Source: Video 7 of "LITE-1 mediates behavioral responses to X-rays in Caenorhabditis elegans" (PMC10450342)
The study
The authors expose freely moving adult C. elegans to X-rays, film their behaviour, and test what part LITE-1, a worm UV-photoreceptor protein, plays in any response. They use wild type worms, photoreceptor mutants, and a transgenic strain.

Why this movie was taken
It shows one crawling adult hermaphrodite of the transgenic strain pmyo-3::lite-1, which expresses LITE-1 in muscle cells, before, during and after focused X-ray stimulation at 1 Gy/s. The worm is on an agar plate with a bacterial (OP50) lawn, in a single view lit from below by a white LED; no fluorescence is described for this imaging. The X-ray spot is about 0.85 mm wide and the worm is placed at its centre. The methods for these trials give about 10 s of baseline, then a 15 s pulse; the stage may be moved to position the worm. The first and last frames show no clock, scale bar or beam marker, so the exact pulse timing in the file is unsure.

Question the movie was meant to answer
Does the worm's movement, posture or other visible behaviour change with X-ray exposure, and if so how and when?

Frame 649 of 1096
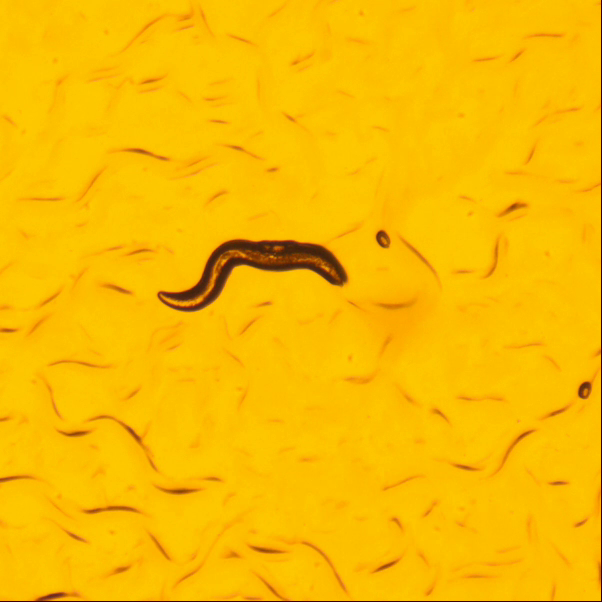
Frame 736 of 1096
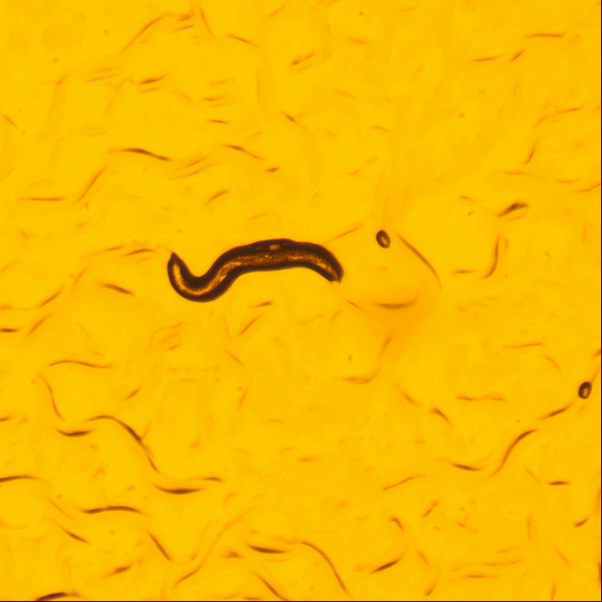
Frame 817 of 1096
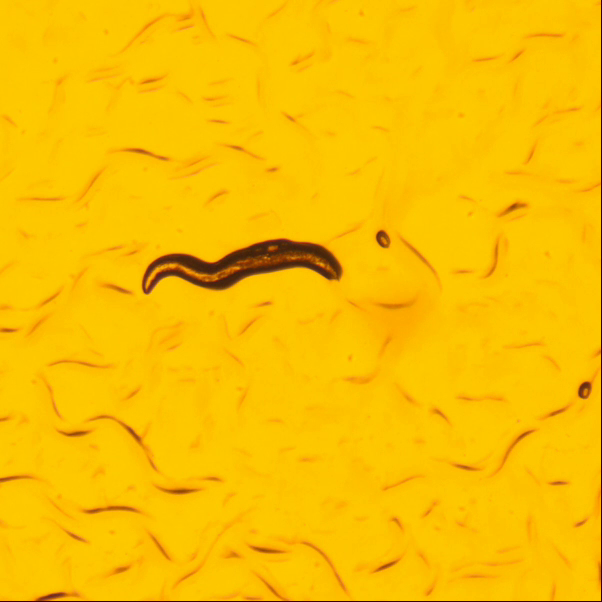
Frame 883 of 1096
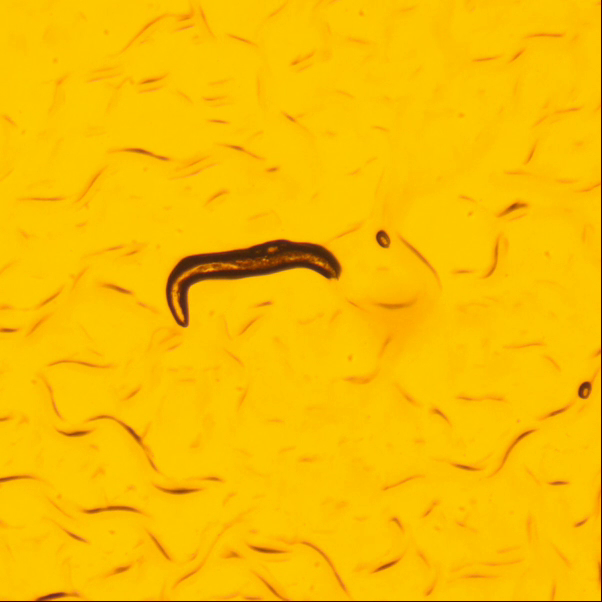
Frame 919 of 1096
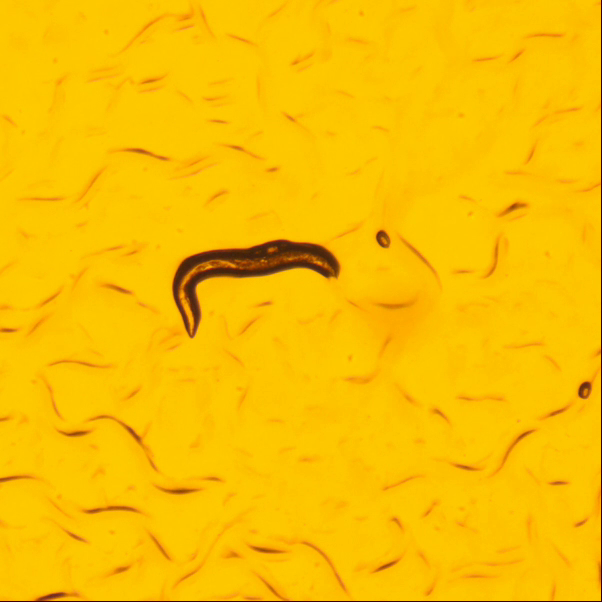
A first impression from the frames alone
The body stays about 15-17% short for at least 17 s after the pulse, with almost no decay. Seen: at the last frame the worm is nearly as short as at beam-off, the trunk is thicker than in baseline, and the midbody and rear hardly move. Established: body wall muscle normally relaxes within a fraction of a second in each bend cycle, and a defecation contraction relaxes within seconds. Inference: something outlasts the beam, such as continuing LITE-1 signalling, slow calcium clearance, a long-lived radiolysis product or muscle damage. The near-flat time course looks more like a latched state than a simple exponential recovery.

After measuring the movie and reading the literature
Worm stays shortened after X-rays stop
One worm whose muscles carry a light-sensor protein shortened by about 15% during an X-ray pulse and was just as short when the film ended about 17 seconds later, whereas the one other such worm on film, swimming under a different beam, got most of its length back.

The tests that would decide the cause could not be run: there is no sham-exposed worm of this strain, no second pulse, no calcium signal and no film beyond about 17 s. What follows is one worm and one pulse.

This worm, with LITE-1 in its muscles, shortens during focused X-rays and does not lengthen again before the film ends. Its visible body is 258 px at baseline (SD 2.2), 15% shorter at beam-off and 15% shorter in the last frames; 3% of the loss returned. The plate is steady and no frames repeat. Times assume the labelled frames are the published 15 s pulse.

A tucked tail is not the main cause. Between two marks in the rear half of the trunk the distance falls from about 76 to 55 px and stays there, about 28%, while head tip to mid-trunk loses 6-9%. The marks were followed by an unverified template, so the regional split is provisional. The rear is nearly still; the middle and head move. Two measurements sit awkwardly with a fully held state: projected area partly recovers, though laid eggs confuse it, and the tail end moves 18 px.

The film does not establish a latch, and 17 s cannot separate one from slow recovery. The only other film of this strain, a swimmer under a diffuse beam, also shortens (169 to about 145 px) but is lengthening before the label ends and regains most of its length; later medians of 158-167 px leave a possible residue within the noise. Its motion returns to about 70% of baseline. So shortening is seen in 2 of 2 movies of the strain, and failure to lengthen in 1 of 2. The assays differ in surface, beam and dose rate; agar adhesion or lost egg volume could keep the crawler short without tension. One wild-type and one lite-1 mutant crawler show no shortening after the pulse; lengths during the pulse were not usable.

The paper already holds most of this. Fig. 5D shows bending near zero for 20 s after the beam (N = 12), and the legends give contraction, partial paralysis and slow motor recovery. Length is not plotted there. Diacetyl shortens worms with muscle LITE-1 by 14.8% and makes them lay eggs. Worms driven by channelrhodopsin in motor neurons relax in about 5 s, so this is slower than that benchmark, but Fig. 5D would lead one to expect it.

Verdict: the persistent shortness is real in this animal. Its cause is untested, the latched reading is not supported beyond it, and what is new is a length measurement of a known effect.

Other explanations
1. Latch, catch-like state or muscle damage (about 10%): for, no lengthening for about 17 s in 1 worm; against, the other worm mostly re-extends and regains motion to about 70% of baseline. No second pulse or calcium record exists. 2. Tension ended but the crawler is not pulled back to length, through agar adhesion or loss of egg volume (about 10%): for, agar here versus liquid in Video 5, eggs lost, area partly returns while length does not; against, the tail end still moves and the head moves freely. Not testable in these files. 3. Tucked or hidden tail, or segmentation error, as main cause (about 5%): for, the thin tail tip lies outside the mask and the tail outline changes at frames 443-595; against, compression between marks inside the trunk. 4. Egg-laying posture (about 5%): for, a mid-body bulge is visible by frame 443; against, length was already falling at frames 345-400. No unexposed egg-laying worm of this strain is on film.

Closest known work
Nearest: PMC10450342 (source, opened): same strain and movie, persistent paralysis plotted and slow motor recovery stated; length not measured. PMC13419714 (opened, passages): diacetyl on worms with muscle LITE-1 gives paralysis, egg ejection and about 14.8% shortening, almost the same size; stimulus is a chemical, and no recovery after removal was found in the passages. PMC7755287 (opened, passages): same xuIs98 transgene, UV paralysis; proposes that light-made hydrogen peroxide turns LITE-1 off, which speaks against simple peroxide-driven persistence. PMC4731793 (opened): channelrhodopsin in motor neurons, about 3% area loss, contraction and relaxation each within about 5 s. Edwards 2008, Gong 2016 and Bhatla 2015 were not found by search and not opened; they may contain recovery data. Left as new: a number for post-pulse length and its rear-biased distribution, in one worm.

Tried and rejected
Video 3 length during the pulse failed because the label and circle merged with the mask; only before (112-113 px) and after (114-116 px) are used. Video 1 pulse-period lengths had the same contamination; before 109-113, after 120-121 px, but its mask area fell from about 1630 to 1425, unexplained. Video 5 background-subtracted length was contaminated by the drop edge; the repeat with local background printed nothing and its saved values were read in a check, where a 110-200 px filter was applied and some traces had followed the drop edge (for example frames 75, 221, 401). Its 412-440 value (171 px, 14 frames) may therefore be too high. Landmarks 45, 92 and 235 dropped for late windows. No recovery curve fitted, as there is no rise to fit.

